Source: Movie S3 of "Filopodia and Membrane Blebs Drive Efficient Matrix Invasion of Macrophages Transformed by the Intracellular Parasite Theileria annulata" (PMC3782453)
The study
The authors use TaH12810 cells, a line of bovine (Holstein) macrophages infected and transformed by the intracellular parasite Theileria annulata, as a model of rounded/amoeboid cell invasion. They embed the cells in three-dimensional gels and use live and fixed-cell microscopy to study how they change shape and move.

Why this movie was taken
It is part of the basic description of how single infected cells behave in matrigel, a gelled basement membrane matrix. No drug treatment is mentioned. It is a single grey-scale, transmitted-light panel with no fluorescent marker; whether it is phase contrast or DIC is not stated for this movie. The printed clock runs from 0 to 930 min. The caption gives 30 s intervals, but the file has 559 frames, only about 276 of them distinct, so the step between different pictures is probably a few minutes. Scale bar 10 µm.

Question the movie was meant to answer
How do infected macrophages embedded in matrigel behave over many hours: do they move, in what manner, and what happens to their shape and to the matrix around them?

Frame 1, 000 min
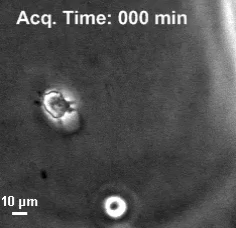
The system is a single bovine macrophage living inside a soft gel of basement membrane proteins, mostly laminin and collagen IV. Theileria annulata lives free in the host cytoplasm as a multinucleate schizont (PMC2946958), and from other work it is known to keep host survival and proliferation signals switched on, so the macrophage behaves much like a disseminating leukaemic cell. A rounded cell in such a mesh has two broad ways to advance: actomyosin contraction can raise internal pressure and push out blebs or lobes that squeeze through gaps, or the cell can open a path by pulling on the matrix or digesting it with proteases. This movie asks which behaviour appears over about 15 hours, and what it leaves in the gel.

At the start, the macrophage is compact but not a smooth sphere. Its granular body, a little under 20 µm across, has an irregular margin and short, pointed projections on two opposite sides; on one side their dark tips lie beyond the body outline, as if already in the gel. This suggests active cortical actin. A bright, dark-rimmed lobe beside the body could be out-of-focus cytoplasm or a pocket already made in the matrix; one frame cannot decide. The smaller round, refractile object farther away is probably another cell at a different depth. Movement cannot yet be judged, and neither parasite nor matrix fibres are resolved.

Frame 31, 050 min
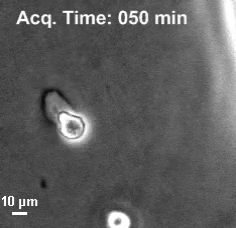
The macrophage shuttles back and forth inside a pocket in the matrix, reversing six times in 50 minutes and moving its centre about 10-16 µm each way, a little less than its own length. It can change ends within 5 minutes, and the vacated space keeps its sharp outline. This settles the earlier doubt: the bright lobe was an open pocket, not cytoplasm. The gel does not close behind the cell, so the matrix has been lastingly displaced, compacted or digested; these images cannot separate those causes.

Such fast reversals suit rounded, weakly anchored migration, with actomyosin contraction probably switching the front from one end to the other. The outline changes from stroke to stroke, from rough and tapered to smooth, and ends as a teardrop with its tail toward the empty pocket. Short dark-tipped fingers reach into the gel at one end at 10-15 min, so the cell probes the wall as well as turning at it.

The wall emptied at 50 min has not moved, and the opposite one lies only 1-2 µm farther out, so net excavation is small. A dark speck meanwhile shifts about 6 µm and the neighbouring cell shifts too, but the emptied wall does not follow, so gel creep or drift is not what moves this cell or shapes its pocket.

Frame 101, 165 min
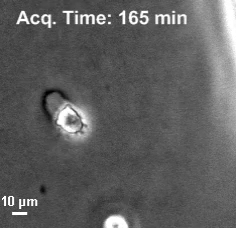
The macrophage is still patrolling its pocket rather than travelling through the gel, and it never settles at one end for long. Between 50 and 165 min it reverses about fifteen times, on average every 7-8 minutes, so some turns between views may be missed. Crossings take about 5 minutes. The two end walls stay roughly 40 µm apart, no farther than before, so the hint that pushing lengthens the pocket is not yet supported. Both ends remain resistant barriers, and turning soon after arrival suggests that contact with the wall triggers or permits repolarisation.

The cortex keeps remodelling with each stroke: the cell is a smooth oval at 95 and 125 min, knobbed or angular at 70 and 80 min. At the walls it puts out short projections, one or two dark tips at one end at 105 and 115 min, and a row of short points at the other at 150 and 165 min. These are probably actin-rich probes rather than blebs, because they are narrow and pointed, and they have not opened a visible path.

The neighbouring cell also moves out of and back into the field repeatedly, faster than the slow drift, so much of its shift is its own movement.

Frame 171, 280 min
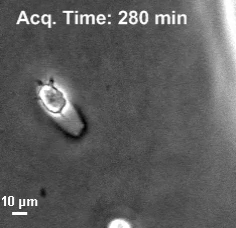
The macrophage still cannot leave its pocket, but it now probes the gel more forcefully and at both ends, and the pocket starts to grow. It reverses about a dozen times between 165 and 280 min, roughly every 10 minutes, usually with a smooth front and a blunt tail while crossing, as at 225 min.

On most visits the leading side drives finger-like projections a few micrometres into intact matrix: at one end at 190-210, 230, 245, 265 and 280 min, at the other at 220, 235 and 255 min. They are longer than those at 165 min and more finger-like than rounded blebs, so actin polymerisation probably extends them, perhaps with local proteolysis. They vanish each time the cell crosses, leaving no resolved side channel.

Yet both walls move outward in opposite directions, by about 4-5 µm each, so the pocket lengthens from about 40 to about 45 µm. Drift could not push both ends apart, which revives the idea that repeated visits enlarge the pocket, though digestion and compaction remain indistinguishable.

The neighbouring cell leaves and re-enters the field at least five times, supporting its own back-and-forth motility.

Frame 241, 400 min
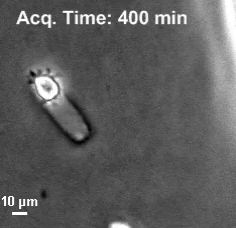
The macrophage lengthens its pocket in small steps, each following visits by fingers and body to an end wall. It keeps crossing about every 10 minutes, with some eleven reversals between 280 and 400 min, and covers about 25-30 µm within 5-10 minutes.

At the end it probes most, fingers enter the gel at 300, 320, 335, 355 and 375 min, and each time the cell backs away the emptied wall has moved little or advanced by up to about 3 µm. By 400 min the rounded body fills the new space, with another row of short projections in the gel beyond. At the opposite end fingers splay at 310, 345, 365 and 385 min, and that wall also creeps out, by about 3 µm in all. This amends the 280 min view that probing left no opening: the projections probably prepare the matrix, by local proteolysis or by pushing, and the body then widens the gap. Only part of the fingers' reach is kept.

The pocket is now about 50-55 µm long, up from about 45 µm, and since both ends move apart drift cannot explain it. In mid-crossing the body can be broad and angular, with corners against the side walls, as at 360 and 380 min, suggesting contact or weak adhesion along the wall while contractility is redistributed.

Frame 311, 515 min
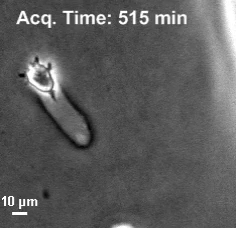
The macrophage now works on both ends of its pocket in turn, building a longer tunnel by widening what it already has. It reverses nine times between 400 and 515 min, about every 10-15 minutes, and at its fastest crosses some 30 µm within 5 minutes.

At one end it sends thin fingers into the gel at 410 and 455 min; at the other it does so at 420, 440, 465, 490 and 515 min. Each emptied wall is again about 1-2 µm farther out after some visits, so the pocket is now about 60-65 µm long. This supports fingers preparing the matrix before the body widens it. At 515 min the fingers reach several micrometres past the wall seen at 505 min. Proteolysis and force remain inseparable here.

A constricted knob now forms at the rear during many crossings, as at 460, 485 and 500 min, and lies on the opposite side when the direction reverses. At 495 min the cell, just leaving one end, drags a long tapered tail behind it; by 500 min this is a short round knob at the rear. Such rounding-up is what actomyosin contraction of a trailing tail would produce. A thin strand behind the body at 515 min is probably a retraction fibre, suggesting some adhesion to the wall.

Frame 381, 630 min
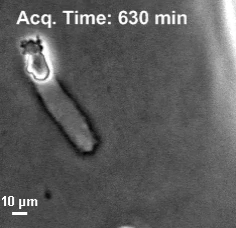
The macrophage now extends its tunnel at both ends by repeating one cycle: probe the gel, withdraw, then return and widen the opening. At 595 min it pushes a narrow tip through the end wall. When it leaves, a small notch remains there at 605-620 min, and by 630 min a thick, finger-bearing lobe occupies gel beyond it, joined to the body behind. This is the clearest evidence yet that thin protrusions prepare a path before the body follows, and that the path stays open unaided. The opposite wall keeps a similar notch on the side where fingers had been at 555, 585 and 610-615 min. From end to tip, the tunnel is now about 80-85 µm, up from roughly 65 µm.

Inside, the cell covers about 55 µm within 10 minutes, with single 5 minute strides of 35-40 µm, or 7-8 µm/min, usually trailing a constricted rear knob that is probably contracted by actomyosin. Open space therefore allows fast travel, while intact gel limits progress. The body has also widened the newer end of the tunnel to the 17 µm of older parts after several visits. Lasting notches favour digestion or plastic deformation over elastic stretching, but do not separate these two.

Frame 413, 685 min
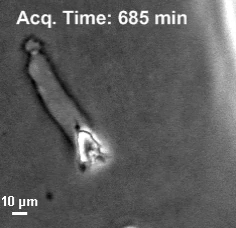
The macrophage keeps probing and widening at alternate ends, and by 685 min it is pressing into gel at the older end. It crosses the tunnel three times, including about 55 µm within roughly 10 minutes between 650 and 660 min, so confinement by intact gel, rather than motor capacity, still limits net travel.

When it leaves the newer end, its former finger-bearing lobe proves to have filled a real chamber at the tip of the tunnel, about 10 µm wide and joined to the rest by a narrow neck some 7 µm wide. The cell returns there at 660-670 min, fills the chamber and splays new fingers from it. Once it has pulled out by 675-680 min, the chamber is about 13 µm wide and reaches roughly 3 µm deeper, and the neck has opened to about 9 µm. One visit of some 10 minutes therefore enlarges the excavation in every dimension, though well short of the fingers' reach.

At the opposite end, fingers occupy the notch at 645 min and a thin spike still lies in it at 650 min as the body withdraws. By 685 min the wedge-shaped body sends dark projections several micrometres past the old wall at two corners. This two-pronged front suggests competing actin-rich protrusions, while the small rear knob is probably a contracted tail.

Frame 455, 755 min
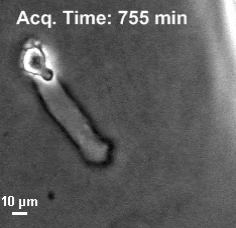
The macrophage turns brief pushing into larger, lasting excavation at the older end of its tunnel after a longer stay. The short visit at 685 min gains little: by 695 min the fingers are gone, the wall is smoothly rounded and lies only about 3 µm farther out, several micrometres short of one of the two corners they had reached. The earlier notch has been absorbed into this smooth curve. Either the matrix partly recoiled or thin finger channels closed below what the images resolve.

The cell then makes a brief visit to the end chamber, with fingers at 700-705 min, which leaves it and its neck about 1-2 µm wider. Back at the older end it stays from 715 to 740 min, pressing short fingers into the gel that become dark clusters at two corners by 725-735 min. They are largely gone by 745 min, yet the wall emptied by 750-755 min is squared and flared, about 7 µm farther out. Lasting change favours slow plastic deformation or local proteolysis, still inseparable.

Crossing over 60 µm takes about 10 minutes, with a round rear knob that reappears opposite the direction of travel, consistent with repolarised actomyosin contraction. At 755 min the cell sends small lobes into the end chamber again.

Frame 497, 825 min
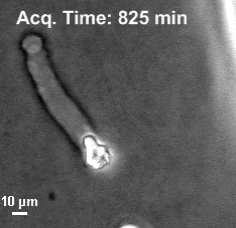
The macrophage now turns its end chamber into a usable extension of the tunnel. At 760-765 min it drives dark-tipped fingers into the gel beyond; when it leaves, the chamber is angular and about 3 µm deeper, but its wall lies about 5 µm short of the fingertips, and the neck has opened to about 12 µm. The cell fills the chamber again at 805-810 min, with fingers all round its front, and at 815 min it is already leaving, drawing a long tapered tail back out through the neck. The emptied chamber is smoothly rounded, about 15 µm between its rims, and the neck is just as wide, so the constriction has almost gone. Fingers thus seem to open only part of their reach, with the body probably smoothing and widening it.

The older end also sits 2-3 µm farther out by 800 min, so the tunnel spans about 100 µm.

The cell makes single 5 minute strides of about 40 µm, or 8 µm/min, the same fast travel as before. The rear knob is absent at 790 min, as the cell pulls away from the wall, then is present on the opposite side by 795 min. Contractility was probably redistributed during this reversal.

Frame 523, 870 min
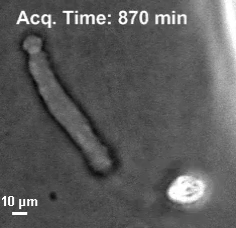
The macrophage escapes its tunnel, probably by changing depth rather than digging straight ahead. From 830 min it stays at the older end with short fingers in the gel. By 840-845 min it has drawn into a small, very refractile disc about 14 µm across, still ringed by short projections, perhaps because its body is lengthening along the viewing axis. At 850 min a bright knob remains at the end of the tunnel while the rest of the cell lies just beyond it, blurred and ringed as an out-of-focus body is, which supports a change of depth. Mitotic rounding is unlikely, since one motile cell of about its former size emerges within 10 minutes. At 855 min its tapered rear still touches the end wall, and by 870 min it lies about 55 µm beyond, having travelled at roughly 3 µm/min, slower than its runs inside the tunnel.

Yet the end wall is rounded and closed by 860 min, only 2-3 µm farther out, and no new tunnel links it to the cell. As earlier excavation was slow and lasting, the cell probably slipped through an out-of-plane opening into weaker gel, or along a gel boundary. Elastic opening and closure remains possible. The roughly 100 µm tunnel stays open without its occupant, so its shape is held by remodelled matrix, not by the cell.

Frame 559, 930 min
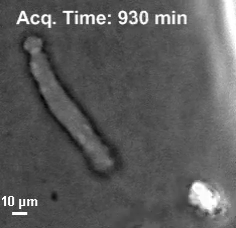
The escaped macrophage switches from fast travel to slow advance, probably because it has met resistance again. From 870 to 930 min it moves only about 15 µm farther from the tunnel, roughly 0.2-0.3 µm/min against about 3 µm/min during the escape. The smooth oval cell becomes compact by 880 min, with an irregular fringe of short lobes or fingers on its leading side that keeps changing until the end. This resembles its earlier probing of end walls, so actin-rich protrusions are probably testing the matrix while the body follows. The cell leaves no resolved track, so a route in another plane or along a gel boundary still fits best.

The empty tunnel keeps its length of about 100 µm, its end wall and its end chamber for the whole hour. Most of its bore narrows by only about 1 µm and the chamber's neck by about 2 µm, so a small part of the opening may be relaxing elastically, although a slight focus shift could contribute. Such stability makes simple elastic stretching a poor explanation and supports plastic compaction, proteolysis or both, which transmitted light alone cannot separate. Another cell repeatedly appears at the field edge, so back-and-forth motility may not be unique to this macrophage.

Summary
A Theileria-infected macrophage alternates fast travel through open space with slow excavation of intact matrix. At 0 min it occupies a pocket about 35-40 µm long and shuttles between its ends, reversing about every 7-8 minutes. Thin projections, probably actin-rich, touch the gel from the start and clearly enter both end walls by 190-280 min. Repeated visits by fingers and body then lengthen the pocket, a few micrometres at a time, to about 50-55 µm at 400 min, 80-85 µm at 630 min and 100 µm by 825 min. Fingers mark only part of the eventual opening: after the brief visit at 685 min the wall has gained only about 3 µm, after the stay at 715-740 min about 7 µm. Reversals become rarer as the tunnel lengthens. Crossings reach 8-9 µm/min, often with a constricted rear knob that switches sides, consistent with actomyosin repolarising. Between 840 and 870 min the cell becomes small and refractile, then emerges beyond the tunnel, probably through another plane. From 870 min it slows to about 0.2-0.3 µm/min and probes again. The empty tunnel persists to 930 min, narrowing by only 1-2 µm, so lasting matrix change holds its shape. The parasite's contribution is known only from other work.

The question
The movie answers the behaviour clearly, but the mechanism only partly. The macrophage moves throughout, almost always back and forth, in a rounded manner inside its own tunnel. It changes between smooth oval, teardrop, knobbed and finger-bearing forms (280, 630, 755 min), so it combines amoeboid travel with protrusive probing. It lastingly reshapes the matrix, shown best by comparing 0, 630 and 930 min. The movie does not show whether proteolysis, compaction or both make the tunnel, nor how the cell escapes at 840-870 min. A wider-field movie of the same line in matrigel shows several other cells shuttling in short tunnels, so the behaviour is not peculiar to this cell. Without an uninfected control, it cannot be tied to infection.

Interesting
Excavation seems to have two steps: fingers enter the gel, then the body widens the opening (595-630, 665-680, 765-820 min), and longer stays sometimes leave more lasting change. Fingers could deliver proteases: in another T. annulata macrophage line, losing c-Jun lowers MMP9 activity and passage through Matrigel (PMC4222746). They could also work mechanically, as cancer cells do in plastic gels, where protrusions open channels without proteases (PMC6175826). In another movie of the same line, an actin probe is strongly concentrated in such finger-bearing protrusions. Confidence is moderate. Test with quenched fluorescent matrix and protease or actin inhibitors.

The rear knob is lost and reforms on the opposite side during reversal (790-795 min). It could be a uropod-like contractile rear, with wall contact triggering repolarisation. I am confident about the switch, less so about its cause. Test with myosin and RhoA activity reporters, ROCK inhibition and microchannels with blocked ends.

The cell escapes without a visible new tunnel after becoming a refractile disc (840-870 min). It may have found weaker gel above or below, although transient elastic opening remains possible. Confidence is low. Test with three-dimensional imaging of labelled matrix and embedded beads, which would reveal the route and any recoil.

